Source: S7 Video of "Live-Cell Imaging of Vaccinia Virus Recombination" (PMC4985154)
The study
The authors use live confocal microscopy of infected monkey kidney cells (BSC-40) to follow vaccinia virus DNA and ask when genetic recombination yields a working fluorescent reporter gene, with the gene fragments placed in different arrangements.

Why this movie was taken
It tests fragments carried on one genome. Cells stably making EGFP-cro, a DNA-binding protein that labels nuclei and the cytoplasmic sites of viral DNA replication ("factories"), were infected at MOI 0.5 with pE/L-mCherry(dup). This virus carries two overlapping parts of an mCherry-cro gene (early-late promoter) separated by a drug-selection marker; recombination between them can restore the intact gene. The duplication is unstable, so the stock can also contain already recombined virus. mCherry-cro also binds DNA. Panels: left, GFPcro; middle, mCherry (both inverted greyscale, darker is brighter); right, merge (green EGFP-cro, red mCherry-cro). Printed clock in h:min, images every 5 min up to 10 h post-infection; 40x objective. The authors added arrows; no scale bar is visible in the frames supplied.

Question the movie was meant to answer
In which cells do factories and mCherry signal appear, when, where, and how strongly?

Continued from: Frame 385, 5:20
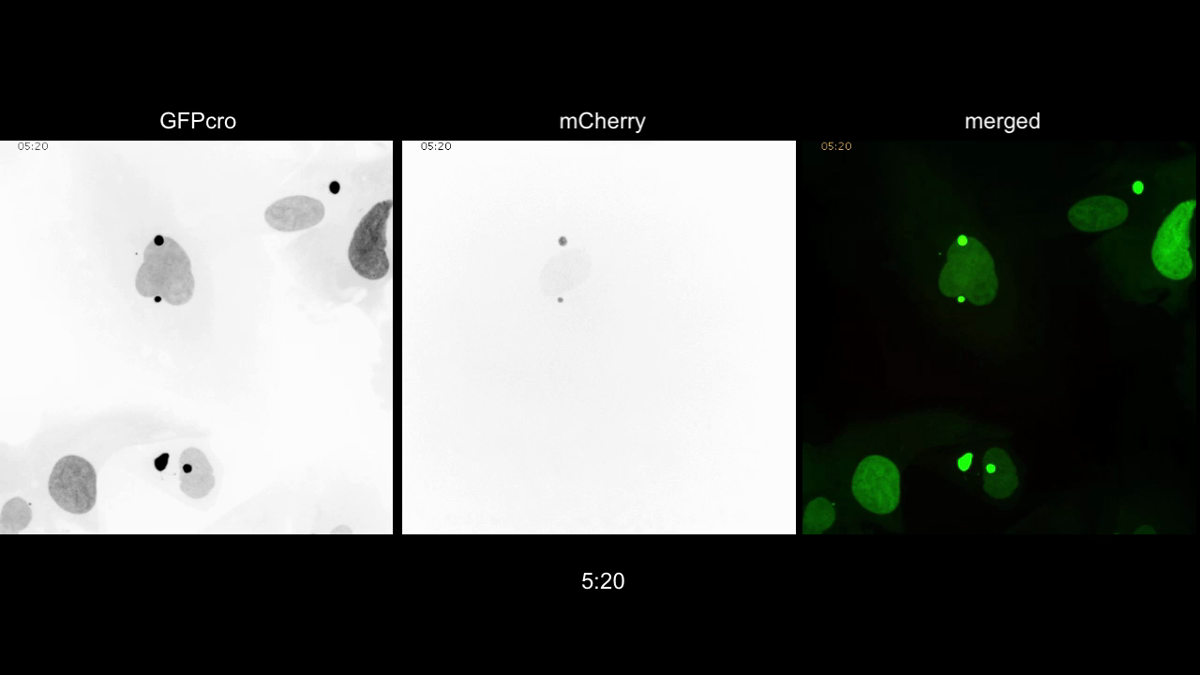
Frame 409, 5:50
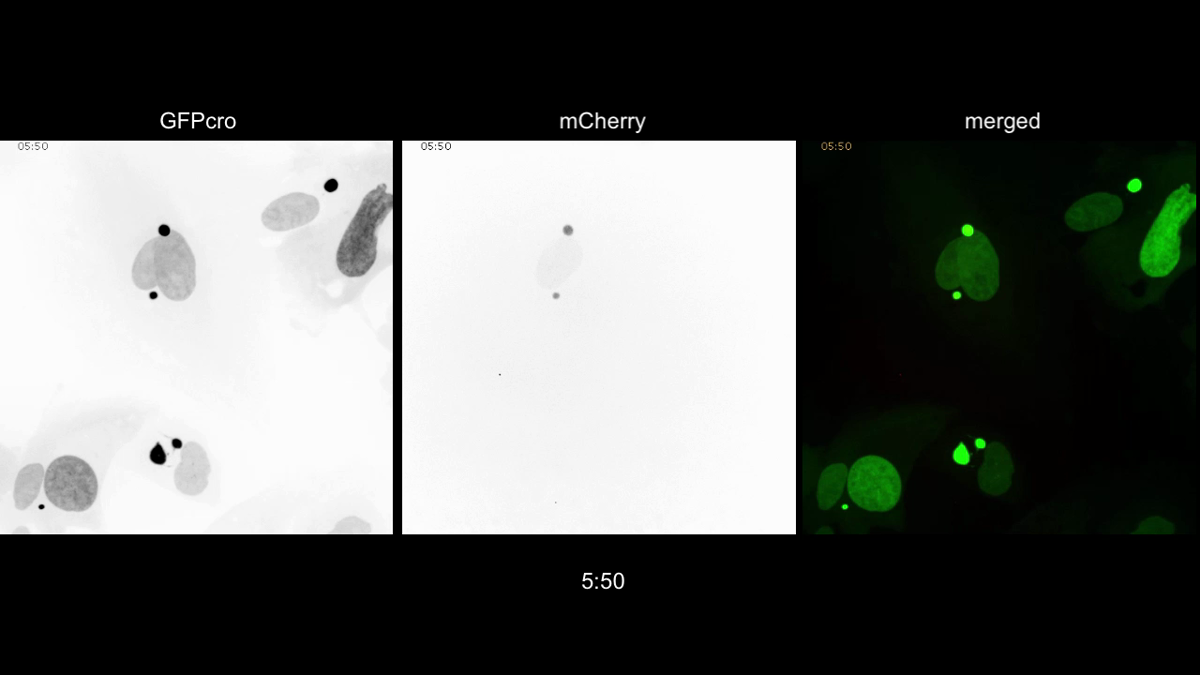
Viral DNA replication has probably begun in a fourth cell, about two hours later than in the others. Beside the leftmost nucleus, an EGFP-cro speck barely visible at 5:20 persists, grows and becomes a distinct round focus by 5:40, as expected for a young factory. Later entry or slower uncoating could explain the delay. It has no detectable mCherry yet.

The older factories also enlarge, so viral DNA is probably still accumulating. In the uppermost cell, the second factory leaves the nuclear cleft by about 5:35. Its mCherry strengthens, with a smaller gain at the main factory, while the nuclear haze stays faint. In the lower cell, the third factory reaches the nuclear edge by 5:30, then moves off it and approaches the merged factory, which becomes teardrop-shaped. A narrow gap remains, so fusion isn't established. This cell and the upper-right cell remain mCherry-negative roughly 2.5 hours after replication became visible; large amounts of parental viral DNA are still not yielding detectable reporter.

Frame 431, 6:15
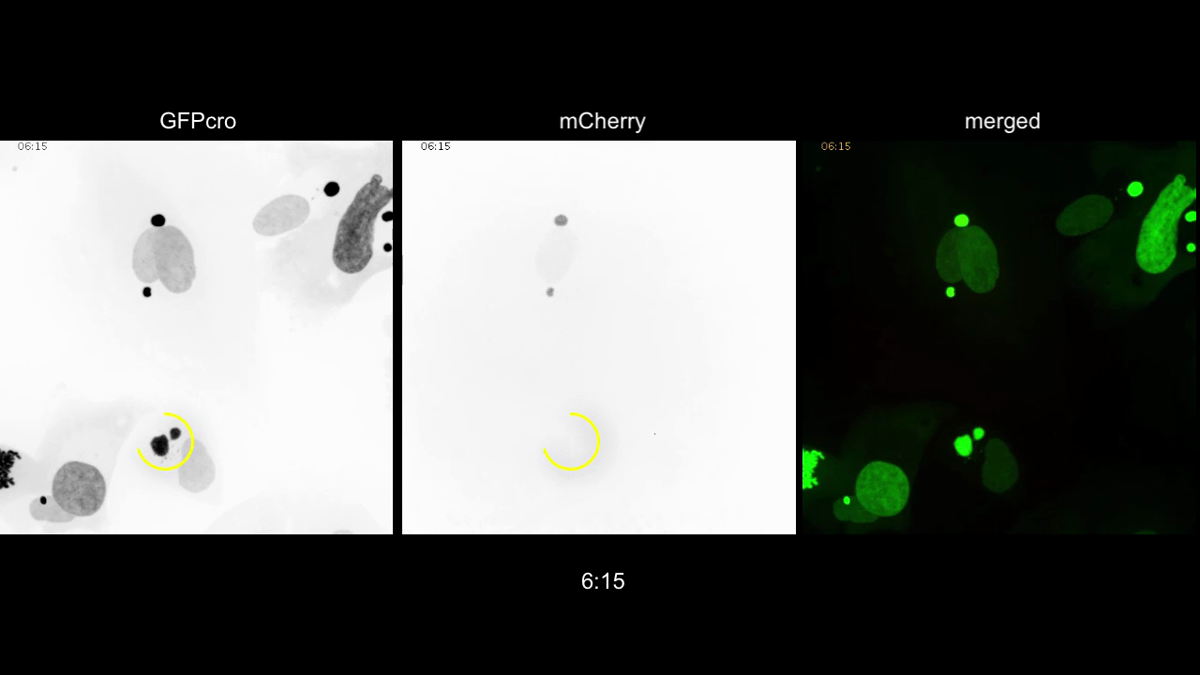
The mCherry-negative factories in the lower cell still yield no detectable reporter, about three hours after replication became apparent. The authors begin circling them, and the matching mCherry region stays at background. The larger merged body changes from a teardrop to a rounder, bumpy mass, again suggesting it is soft. The third factory moves up and nearly touches it, but fusion remains unproven.

In the uppermost cell, the main factory pulls off the nuclear edge and flattens into an oval. Both factories keep their mCherry-cro without a clear gain. In the fourth infected cell, the nucleus swings round and overlaps its neighbour's while the young factory travels to its far side, so transport and rotation probably act together. It remains mCherry-negative.

A cell with condensed, finger-like chromosomes enters at the left edge by 6:05. EGFP-cro is marking mitotic chromatin there, not a factory; this cell is probably uninfected or early in infection. Two compact EGFP-cro bodies also come into view beside the rightmost nucleus. They are probably established factories, without detectable mCherry.

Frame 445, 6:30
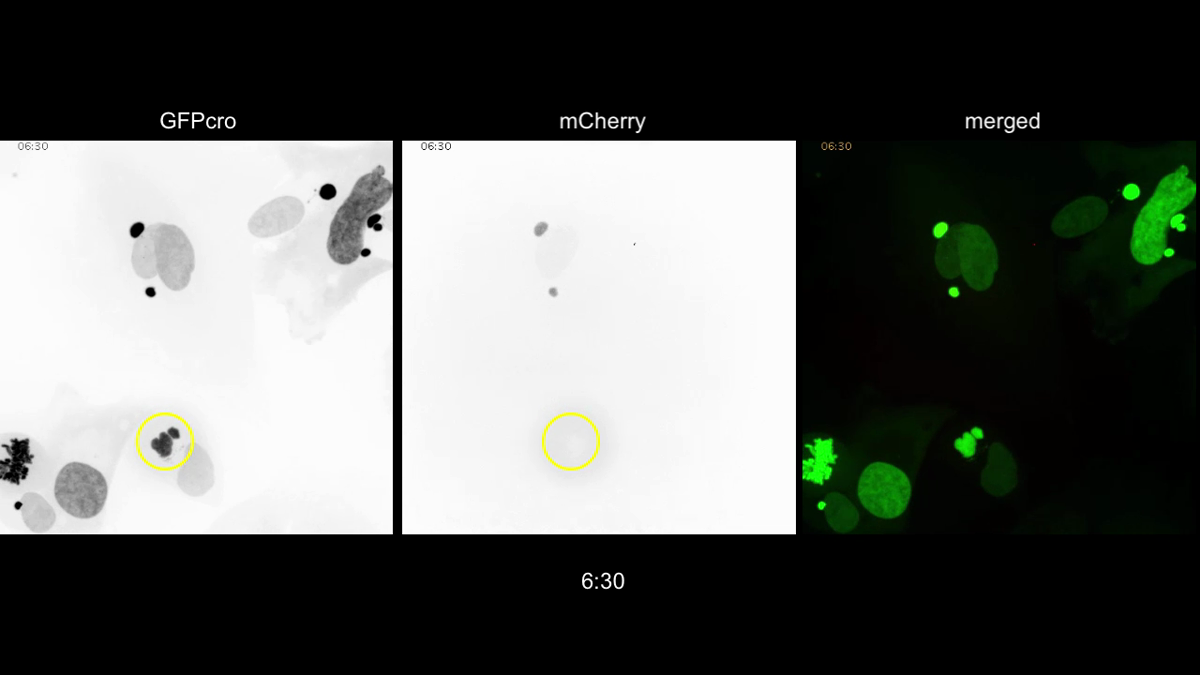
The large factory in the lower cell is loosening into lobes, probably as it moves from mainly copying DNA into late infection. In other work, factories become irregular and develop cavities as late transcription, translation and virion assembly begin. Its rounded, bumpy mass becomes a cloverleaf by 6:20-6:25, and its EGFP-cro looks less uniformly dense. The third factory now appears to touch it, though a constriction still marks the boundary, so fusion remains unproven. The whole circled area is mCherry-negative, so even contact between mature factories has not yet yielded detectable reporter.

In the uppermost cell, the main factory flattens against the nuclei, then slides quickly around the smaller one between 6:25 and 6:30, carrying its mCherry-cro with it. The fourth infected cell's nucleus separates from its neighbour's, with the factory staying at its edge. Beside the rightmost nucleus, the upper factory also becomes lobed, without mCherry. The mitotic cell, now mostly in view, keeps its splayed, condensed chromosomes unseparated, consistent with prometaphase.

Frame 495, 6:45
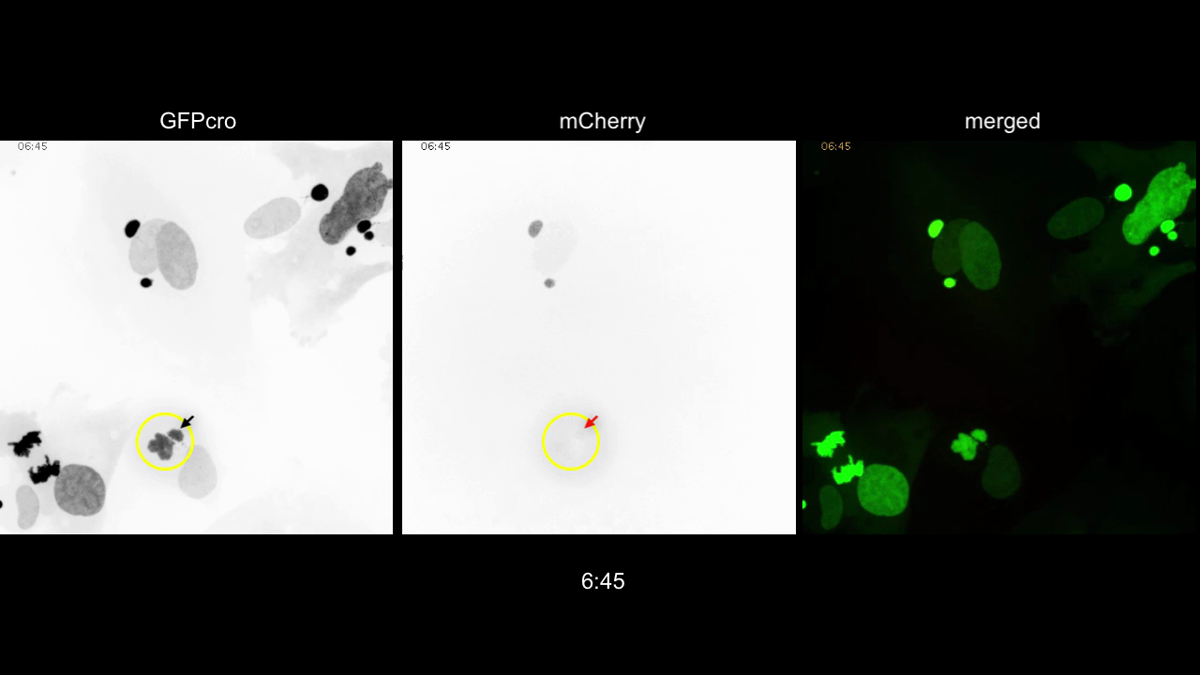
The lower cell may be at the threshold of switching on the reporter. The authors' paired arrows point at its smaller factory, where it touches the larger lobed mass, but I cannot separate any mCherry there from background. If this marks first expression, it comes more than three hours after replication became visible, as expected for a gene rebuilt on replicating DNA; the arrows could instead mark factory contact. The smaller factory flattens against its neighbour, which stays lobed with uneven EGFP-cro, while a constriction persists, so their DNA need not have mixed.

In the uppermost cell, the smaller factory moves toward the nuclei, and both factories keep their mCherry-cro without a clear gain. The upper-right cell's factory stays mCherry-negative.

The mitotic cell enters anaphase. Its chromosomes are still one cluster at 6:35, are pulling apart with trailing arms at 6:40 and form two separated sets by 6:45. Its spindle is therefore working, and no viral factory is apparent, so it is probably uninfected or early in infection.

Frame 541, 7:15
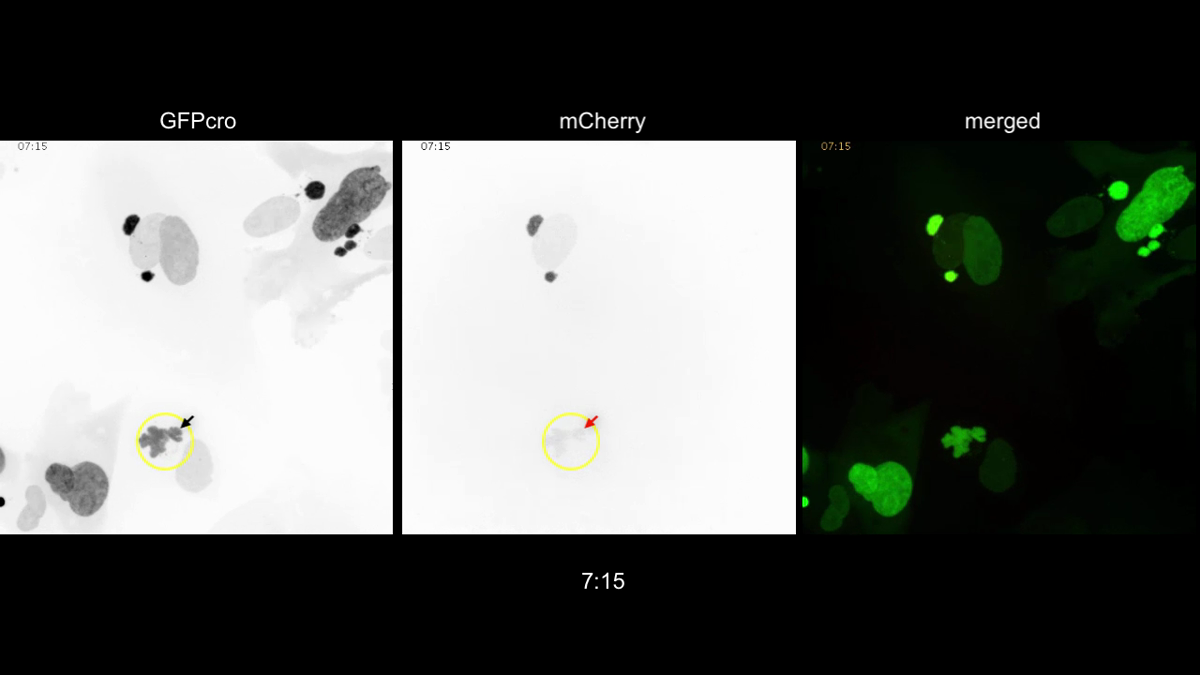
The lower cell has now switched on the reporter, about three and a half to four hours after its replication became visible. mCherry-cro is just detectable over its factory by 6:55-7:00 and becomes a faint factory-shaped pattern by 7:15. EGFP-cro at that factory falls over the same period, arguing against bleed-through. In this system, a gene rebuilt during replication is typically seen about 3.3 hours after factories appear, as late expression begins, whereas a gene already intact in the stock is seen at once (PMC9415595). The lower cell's delay fits the first class and the uppermost cell's early signal the second, though maturation means expression began sooner. The signal spreads over the lobed mass, so it cannot locate the recombination. The smaller factory loses its clear constriction and joins the branched mass, but genome mixing remains unproven and is unnecessary here. The factories around the rightmost nucleus remain without detectable mCherry, but the background is at the display ceiling there, so a trace could be hidden.

In the uppermost cell, mCherry strengthens at both factories and across the nucleus, probably because protein is accumulating beyond what viral DNA concentrates.

The dividing cell completes chromosome segregation: its chromosomes decondense from 6:50, and a rounded daughter nucleus has formed by 7:00, then overlaps its neighbour. The other daughter moves largely out of view.

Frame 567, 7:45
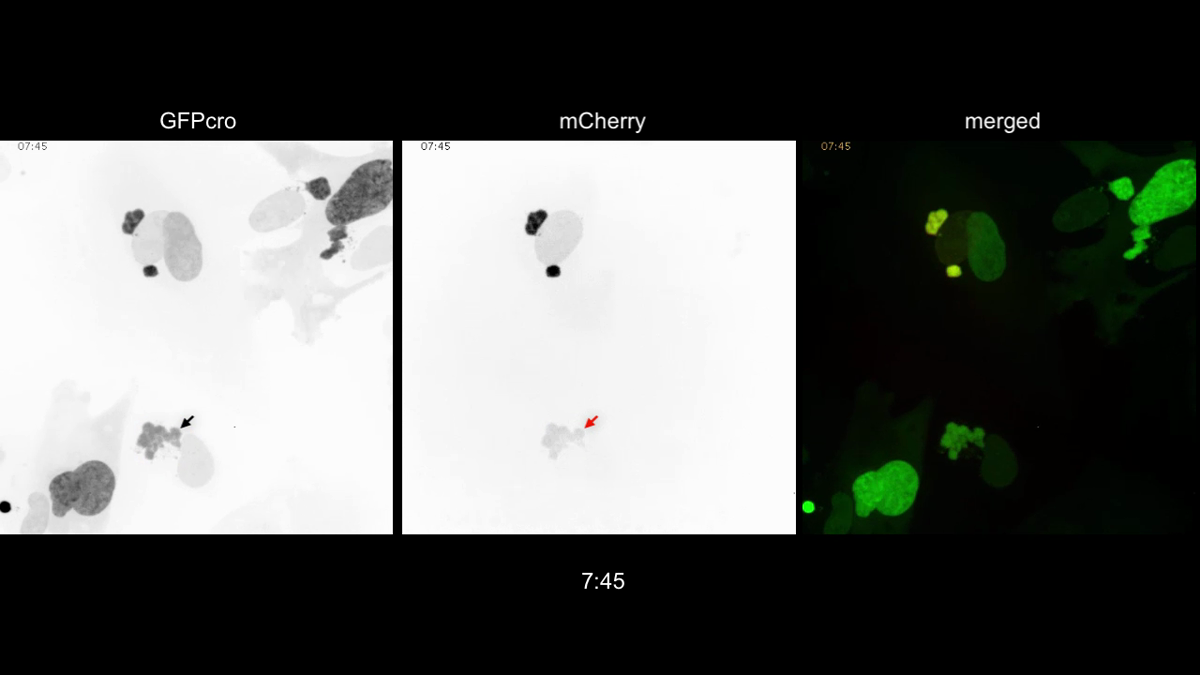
The uppermost cell now makes mCherry-cro rapidly, probably because late transcription from many replicated, intact gene copies adds to early expression. mCherry climbs steeply at both factories, fastest after about 7:30, and its haze over the nucleus strengthens too. The main factory loosens from a smooth oval into lobes by 7:45, suggesting this cell has followed the lower one into late infection.

The lower cell's reporter also about doubles, but remains far weaker, as expected if intact gene copies appeared late or are few. mCherry now traces the whole lobed mass, confirming the switch-on without showing where recombination occurred.

Factories beside the rightmost nuclei become angular, and two below draw into a chain. From about 7:30 both groups carry a trace of mCherry, slightly stronger in the chain, so reporter expression is probably starting there four hours or so after the first upper-right foci. Their EGFP-cro began falling before any mCherry was detectable, so competition from mCherry-cro cannot be the whole explanation. Uninfected nuclei keep their EGFP-cro, so bleaching is not the main cause; viral DNA is probably spreading out or being packaged.

The daughter nucleus from the earlier division, still overlapping its bright neighbour, draws out a small protrusion by 7:45. A herniated piece of the newly rebuilt nucleus is likely.

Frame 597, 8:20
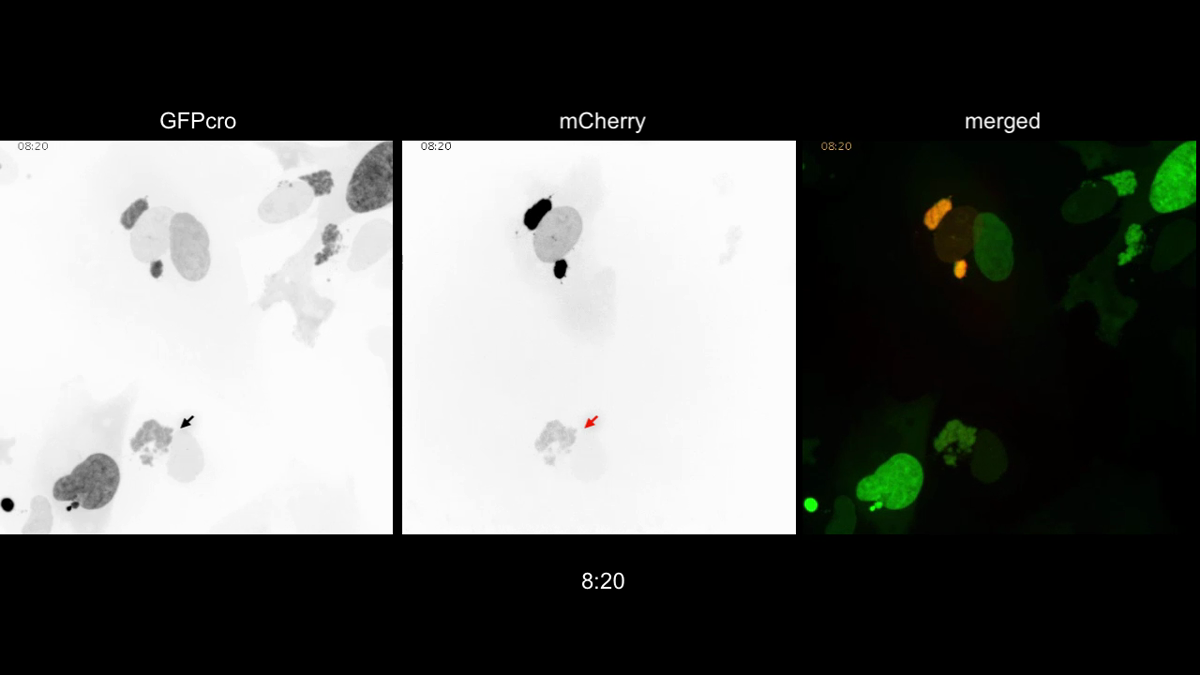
The uppermost cell is now flooding its viral DNA with mCherry-cro, probably from strong late expression of many intact gene copies. mCherry fills both factories to near display saturation by about 8:00 and keeps rising over the nucleus, and a faint haze now fills part of the cytoplasm. EGFP-cro weakens at the factories meanwhile, so mCherry-cro may be displacing it from DNA. Small mCherry specks appear around the factories from about 8:10, perhaps stray viral DNA or forming virions.

The lower cell's factory mass opens into a crescent around a hollow by 8:00, as expected of late factories making virions. Its mCherry rises by about half, and now clearly marks its nucleus too. The fourth infected cell's compact factory, at the edge of the field, gains its first faint mCherry from about 8:10, nearly three hours after its focus appeared.

The upper-right factories fragment and their faint mCherry strengthens, although their EGFP falls and the brighter nucleus beside them stays negative, so this is probably real late expression.

In the bright lower-left pair, the daughter nucleus pinches its protrusion into dense EGFP-cro beads between 7:55 and 8:05. This origin makes a condensed nuclear fragment far more likely than a viral factory.

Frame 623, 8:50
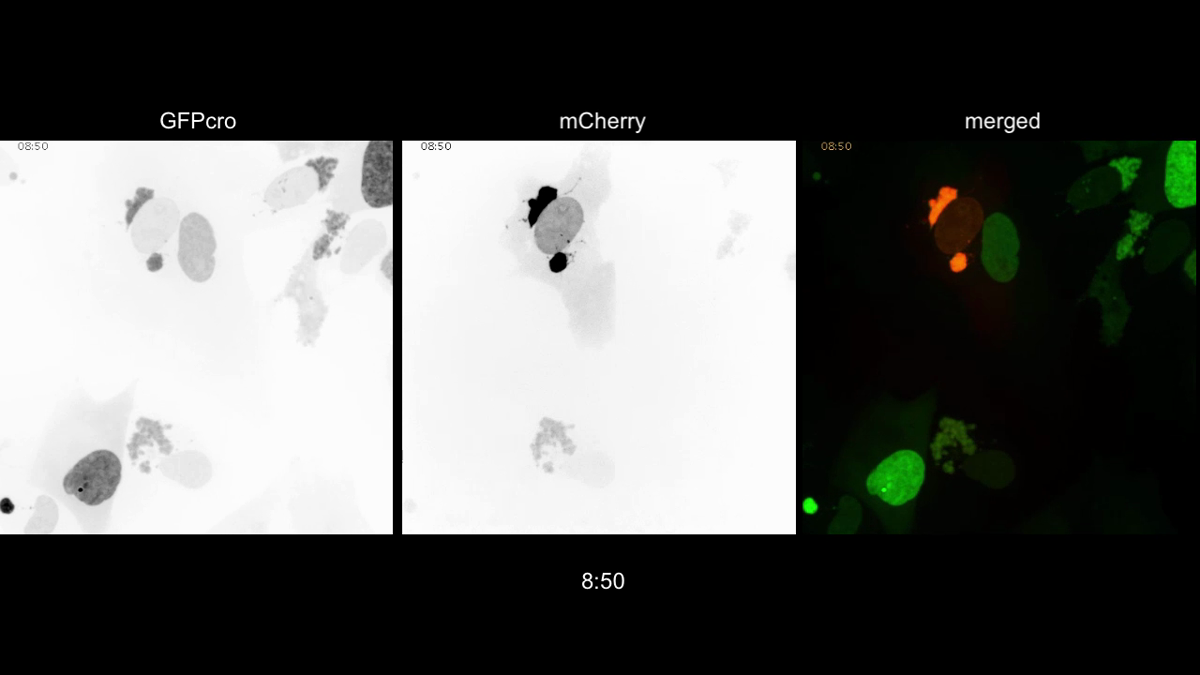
The uppermost cell is well into late infection: its factories are losing their compact form as mCherry-cro floods the cell. The main factory is still a smooth block at 8:35, turns knobbly by 8:40 and spreads along the nucleus by 8:50. Specks and fine mCherry threads extend from both factories by 8:45-8:50. These are probably stray viral DNA or virions drawn along microtubules, since mCherry-cro marks DNA. Cytoplasmic haze also strengthens, suggesting protein is exceeding the available DNA sites. The nucleus separates from its mCherry-negative neighbour, supporting the earlier view that they belong to different cells.

The lower cell's crescent breaks into loosely connected clumps while its nucleus moves away and turns. Its mCherry keeps rising, by about a third in total, and its nucleus darkens too, so the reporter is still being made, only far more slowly than in the uppermost cell. The fourth cell's factory stays compact but gains mCherry several-fold from a very low start.

The upper-right factories fragment further as their mCherry rises, still faint. In the bright lower-left pair, the daughter nucleus slides across its neighbour until their outlines nearly coincide, and the condensed fragment shrinks to small dots lying over them, as expected for nuclear debris rather than a growing factory.

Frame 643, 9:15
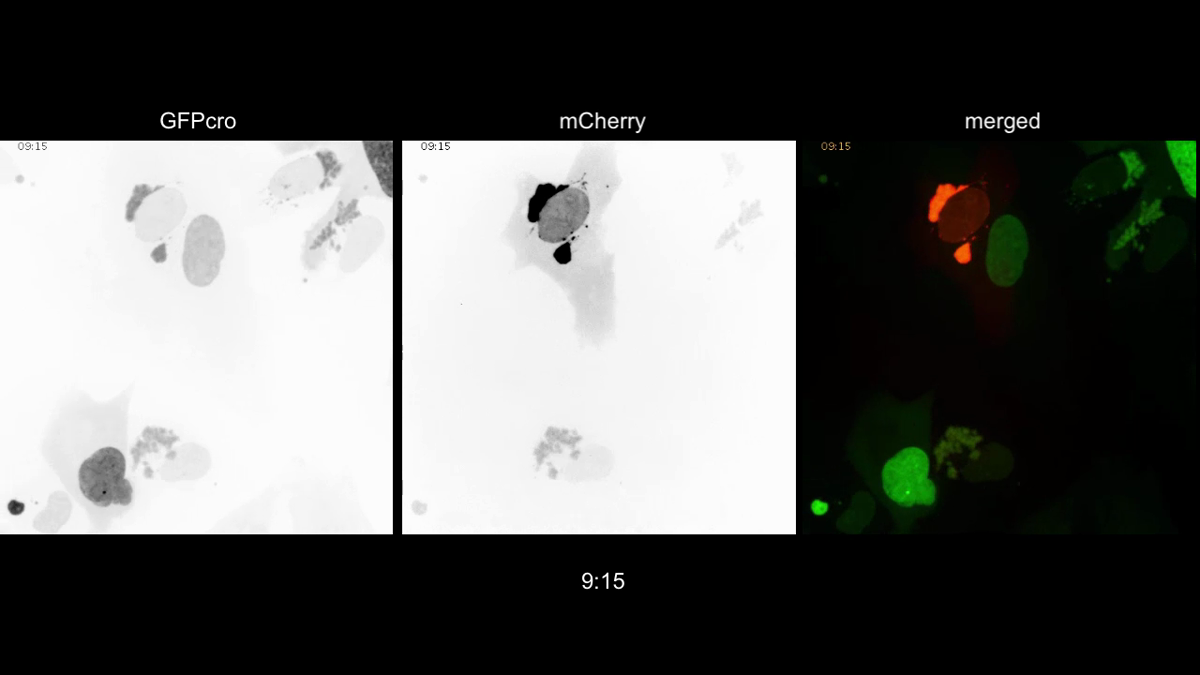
The uppermost cell keeps filling with mCherry-cro. Its nucleus and cytoplasm, including a long process, stand out more clearly, as expected if late expression now exceeds what viral DNA can bind. The smaller factory goes from round to tapered by about 8:55, so it is probably being pulled or deformed. mCherry specks persist around the nucleus and fine threads extend from its upper edge, still plausibly virions or stray viral DNA.

A mottled, EGFP-containing process below the upper-right factories retracts abruptly: it is long until 9:05, shortens by 9:10 and is almost gone by 9:15. Loss of adhesion and cortical contraction are likely; late infection could contribute, but so could ordinary tail retraction. The adjoining factory spreads into a ragged strand whose mCherry is still faint but rising.

The lower cell's clumps rearrange into an open arc and gain a little more mCherry, as does its nucleus. The fourth cell's factory more than doubles its mCherry and turns from smooth to mottled, so this late starter is catching up with the lower cell.

In the bright lower-left pair, lobes bulge beyond the main outline at 9:15, probably the daughter nucleus emerging on the far side of its neighbour. Its fragment's dense dots dwindle, giving no support for a growing factory.

